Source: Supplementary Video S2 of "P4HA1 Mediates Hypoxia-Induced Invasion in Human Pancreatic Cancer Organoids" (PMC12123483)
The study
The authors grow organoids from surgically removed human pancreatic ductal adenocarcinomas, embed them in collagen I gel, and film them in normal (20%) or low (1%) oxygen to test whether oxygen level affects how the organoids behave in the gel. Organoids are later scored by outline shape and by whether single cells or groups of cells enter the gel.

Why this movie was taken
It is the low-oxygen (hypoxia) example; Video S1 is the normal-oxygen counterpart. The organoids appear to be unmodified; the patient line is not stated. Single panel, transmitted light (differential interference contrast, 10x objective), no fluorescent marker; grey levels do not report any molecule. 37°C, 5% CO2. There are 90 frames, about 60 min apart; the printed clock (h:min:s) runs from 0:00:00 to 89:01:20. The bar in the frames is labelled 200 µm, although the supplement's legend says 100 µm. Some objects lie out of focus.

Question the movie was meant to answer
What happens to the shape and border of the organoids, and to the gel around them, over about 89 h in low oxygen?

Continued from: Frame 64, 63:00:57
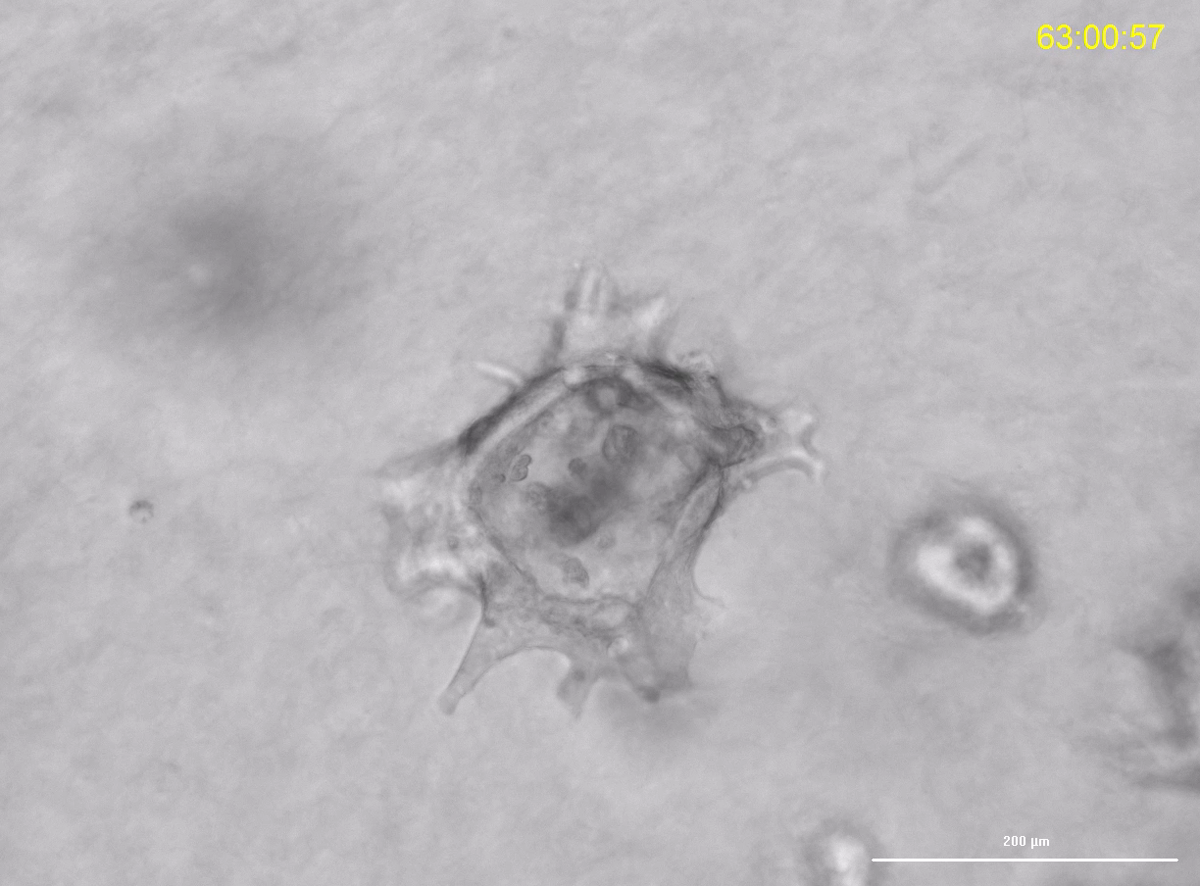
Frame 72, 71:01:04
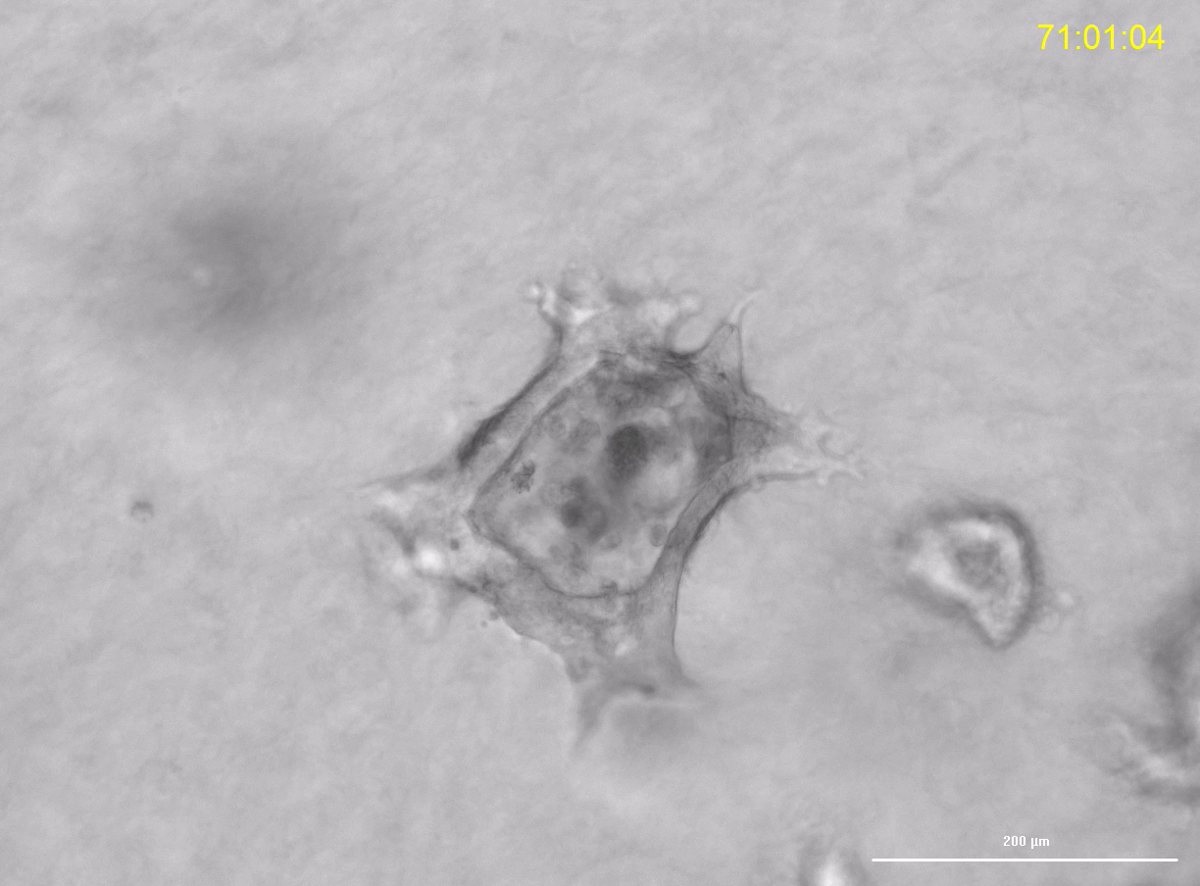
The carcinoma cells keep trading one strand for another while the main invasion gathers into a trunk. At the far pole, the long strand facing away from the round neighbour gains about 15 µm (printed bar) by 67 to 68 h, then is pulled back completely between 68 and 70 h, probably because its tip lost adhesion while actomyosin kept contracting. Meanwhile the adjoining column withdraws by 66 to 67 h, again leaving the small dark body fixed in the gel, and regrows to it by 69 to 70 h. This second return to the body strengthens the case for a reusable path. The column then merges with the middle strand into one trunk, about 25 µm farther out.

The process toward the neighbour also nets about 25 µm, and a new triangular one rises beside it. The concave, taut border between the tips fits traction.

The neighbour, round at 63 h, becomes angular and pointed from 65 h and at 66 and 69 h sends out a process up to about 30 µm long that is gone by 71 h, so its earlier quiescence may partly reflect delay, and its probing is reversible too. The lumen stays open as its contents darken, probably accumulating dying cells. No carcinoma cell clearly detaches, and no fibre alignment is resolved.

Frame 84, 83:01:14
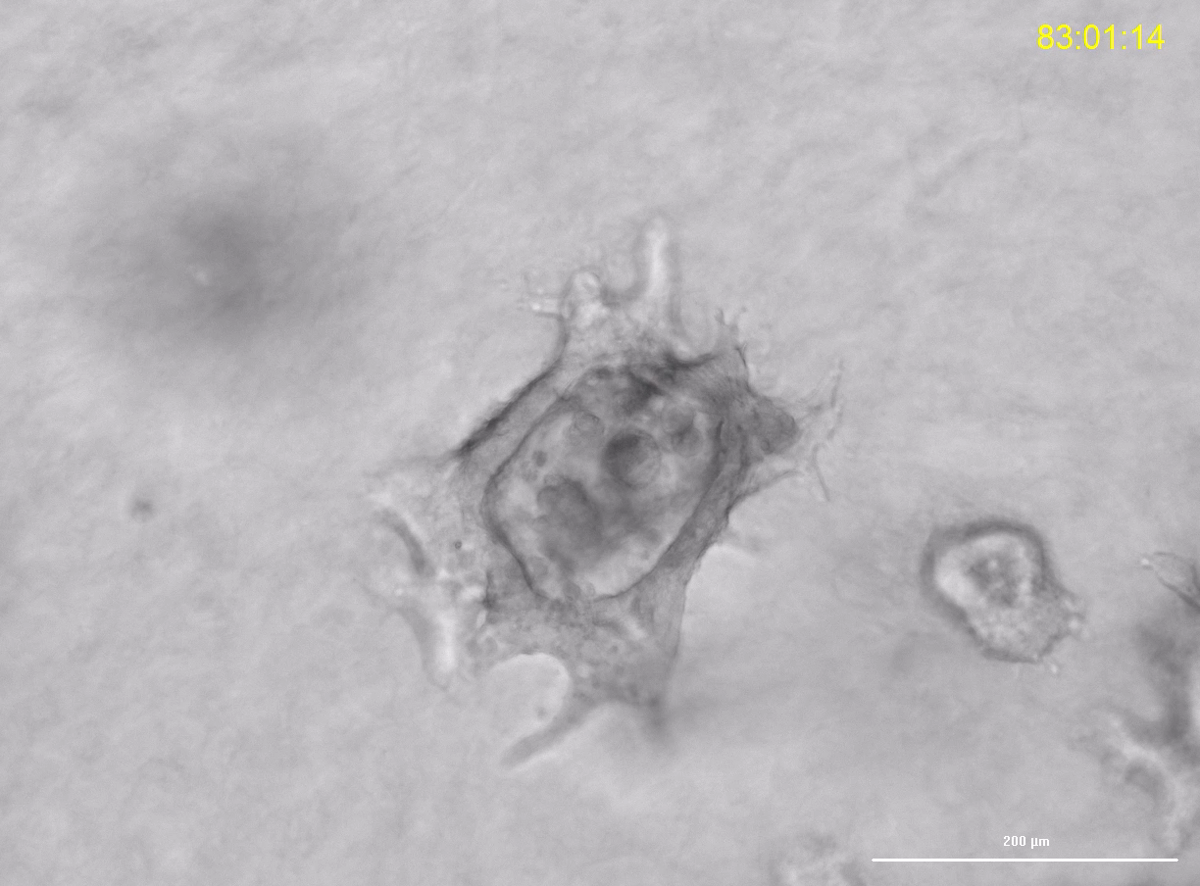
The carcinoma cells are redistributing their collective invasion: the processes facing the round neighbour fail while other strands advance. The main one collapses by 73 h, extends again at 75 to 76 h, and by 78 to 81 h has recoiled into a dark, bulging mass 40 to 50 µm (printed bar) behind its 71 h tip. The triangular process beside it stays sharp until about 82 h and shrinks by 83 h. Fine threads ahead of the mass are probably retraction fibres, though pulled collagen would look similar.

Elsewhere the cells gain ground. The flank facing away from the neighbour, smooth in the first day, spreads as a thin sheet with finger-like processes. The upper pole extends a finger about 45 µm beyond its 71 h edge, mostly after 81 h, and the far-pole trunk sends a branch about 60 µm long sideways. A spike between trunk and spreading flank reaches out by 76 to 78 h, shortens near 80 h, lengthens again by 82 h and is gone at 83 h.

The neighbour now pushes out a granular, ruffled lobe, supporting delayed invasion. The lumen persists; a rounded body inside becomes sharply outlined, perhaps a swollen dying cell or vacuole. No cell clearly detaches.

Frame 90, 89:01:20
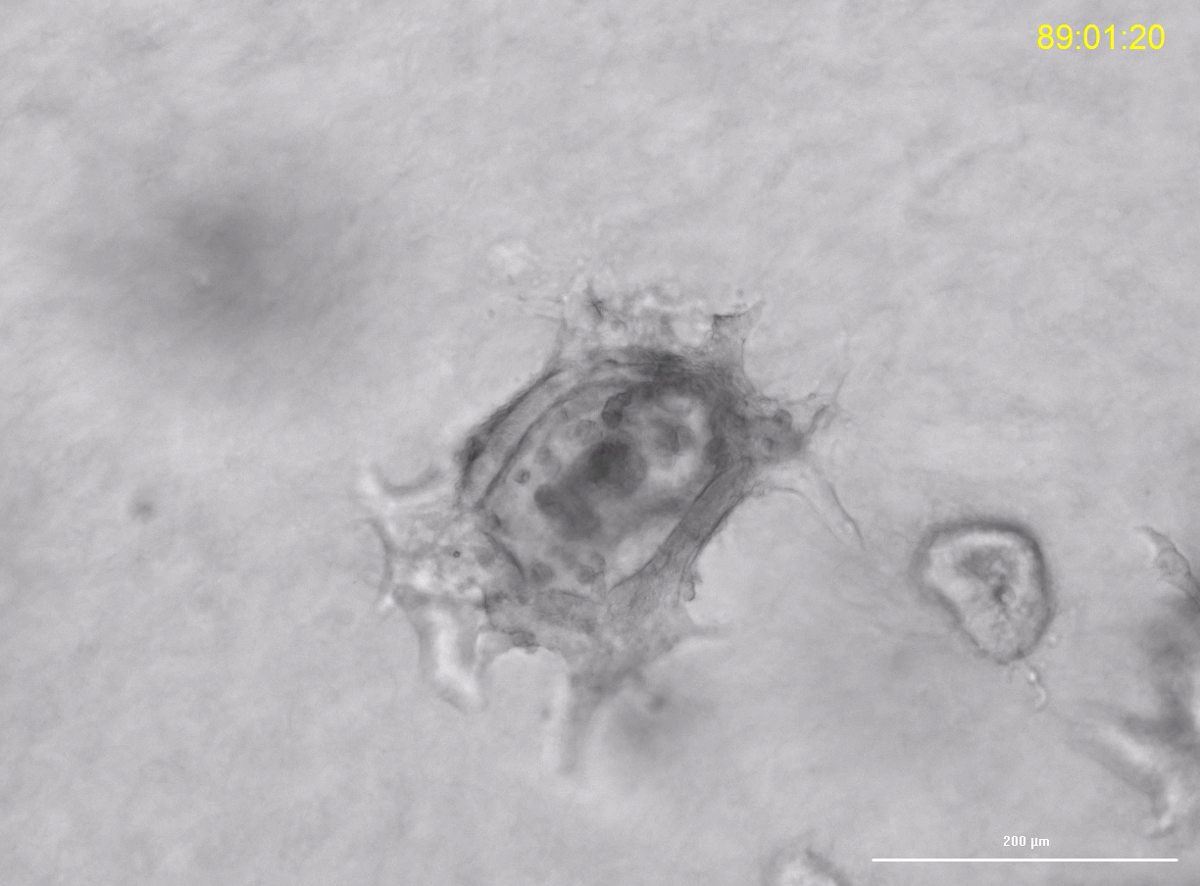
The carcinoma cells keep exchanging one strand for another, so their collective invasion remains reversible to the end. The upper-pole finger grows another 20 to 25 µm (printed bar) by 87 to 88 h, then pulls back about 70 µm within an hour, leaving a ruffled edge and a pale remnant in the gel. Such abrupt recoil suggests adhesion failure under actomyosin tension. The far-pole trunk's sideways branch thins by 84 h, and at 85 to 86 h its tip appears as a separate body about 35 µm long in the gel; by 87 h it lies back against the trunk. It may be a cell that briefly came loose, or a tip whose neck is out of focus. The trunk fans out, then sends a new process into the collagen by 89 h. Toward the neighbour, a long, thin process reappears from 84 to 86 h where the threads lay, perhaps reusing them as tracks.

The neighbour's lobe loses its ruffles but remains as a smooth extension, trailing a beaded thread. An organoid at the field edge bears a spindle-shaped cell on a stalk that seems to join it, though the link is partly out of view. In the main lumen, dark clumps become more distinct, probably dying cells.

Over 89 h in low oxygen, the round cyst has become an irregular, multi-stranded organoid that keeps its lumen, with no lasting single-cell entry seen and no fibre alignment resolved. The gel texture has moved about 30 µm beyond the upper pole but only 10 µm beyond the far pole, a compaction of roughly 4 to 5% in that direction.

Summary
The carcinoma cells form a sealed cyst whose shape probably reflects lumen pressure, wall tension and grip on collagen. The cyst swells by 3 h and partly deflates by 7 h, too fast for growth, so fluid movement is the likely cause. From about 10 h, wall cells extend protrusions into the gel. By 31 h the outline is pentagonal, and by 41 h processes surround most of the border. Between 43 and 53 h some broaden into cell columns continuous with the wall. The concave borders between tips fit actomyosin pulling on collagen anchors.

The longest tip-to-tip span rises from about 160 µm at 0 h to 255 µm at 41 h and 325 µm at 71 h (printed bar; half by the legend). It peaks near 365 µm at 86 to 88 h, then returns to roughly 330 µm at 89 h when the longest finger recoils. Invasion is therefore collective and reversible. The lumen persists throughout and accumulates dark bodies, probably dying cells.

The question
The movie answers this partly. In low oxygen, the main organoid changes from a smooth circle (0 h) to a pointed polygon (19 h), then an irregular body with multicellular strands (41, 71 and 89 h), and its projected area roughly doubles by 71 h. Groups of cells enter the gel. I saw no lasting single-cell entry: most separated bodies look like fragments, one about 35 µm long at 85 to 86 h could be a cell or a tip with its neck out of focus, and cells out of focus could be missed.

The gel does change. Its texture drifts and slowly converges, closing the distance across the organoid by roughly 4 to 5% along one axis and less along the other. Traction could contribute, since tumour spheroids elsewhere contract collagen toward themselves (PMC7854660). However, the convergence starts before the strands and extends far from this organoid, so bulk settling or compaction is equally possible. Fibre realignment and degradation are not resolved.

The normal-oxygen counterpart shows one cyst that also swells early and later shrinks, then becomes a polygon with broad corners and few, short processes. That contrast fits more invasion in low oxygen, but it is one organoid each. An empty-vector organoid in normal oxygen (Video S5) also elongates and sends out strands, so strands do not require hypoxia. Replicates of the same patient line are needed.

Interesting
1. Cells return to abandoned sites marked by small bodies left in the gel: one left near 23 to 25 h and reached again near 30 and 41 h, another, about 45 µm away, left at 56 h and reached again near 63 and 69 h. Earlier strands may have opened a path, or guidance may persist there. The returns are fairly certain, their cause is not. Collagen reflectance imaging with and without protease inhibitors would help.

2. The wall seems to keep its lumen sealed while its outer cells invade. Outer cells may gain protrusive behaviour while inner cells keep apical polarity. Lumen persistence is fairly certain; the seal is inferred. Stain ZO-1, podocalyxin and E-cadherin, and test dextran entry.

3. Organoids sharing the gel differ: one at the field edge bears branching processes and a spindle-shaped cell by 83 to 89 h, while the round neighbour stays unbranched until 65 h, then makes brief processes and one broad lobe that lasts from about 71 h and ends smoother. Clonal state, size or local collagen could explain this. The difference is visible, but the sample is tiny and focus varies. Track many organoids in 3D, then compare their gene expression and local stiffness.

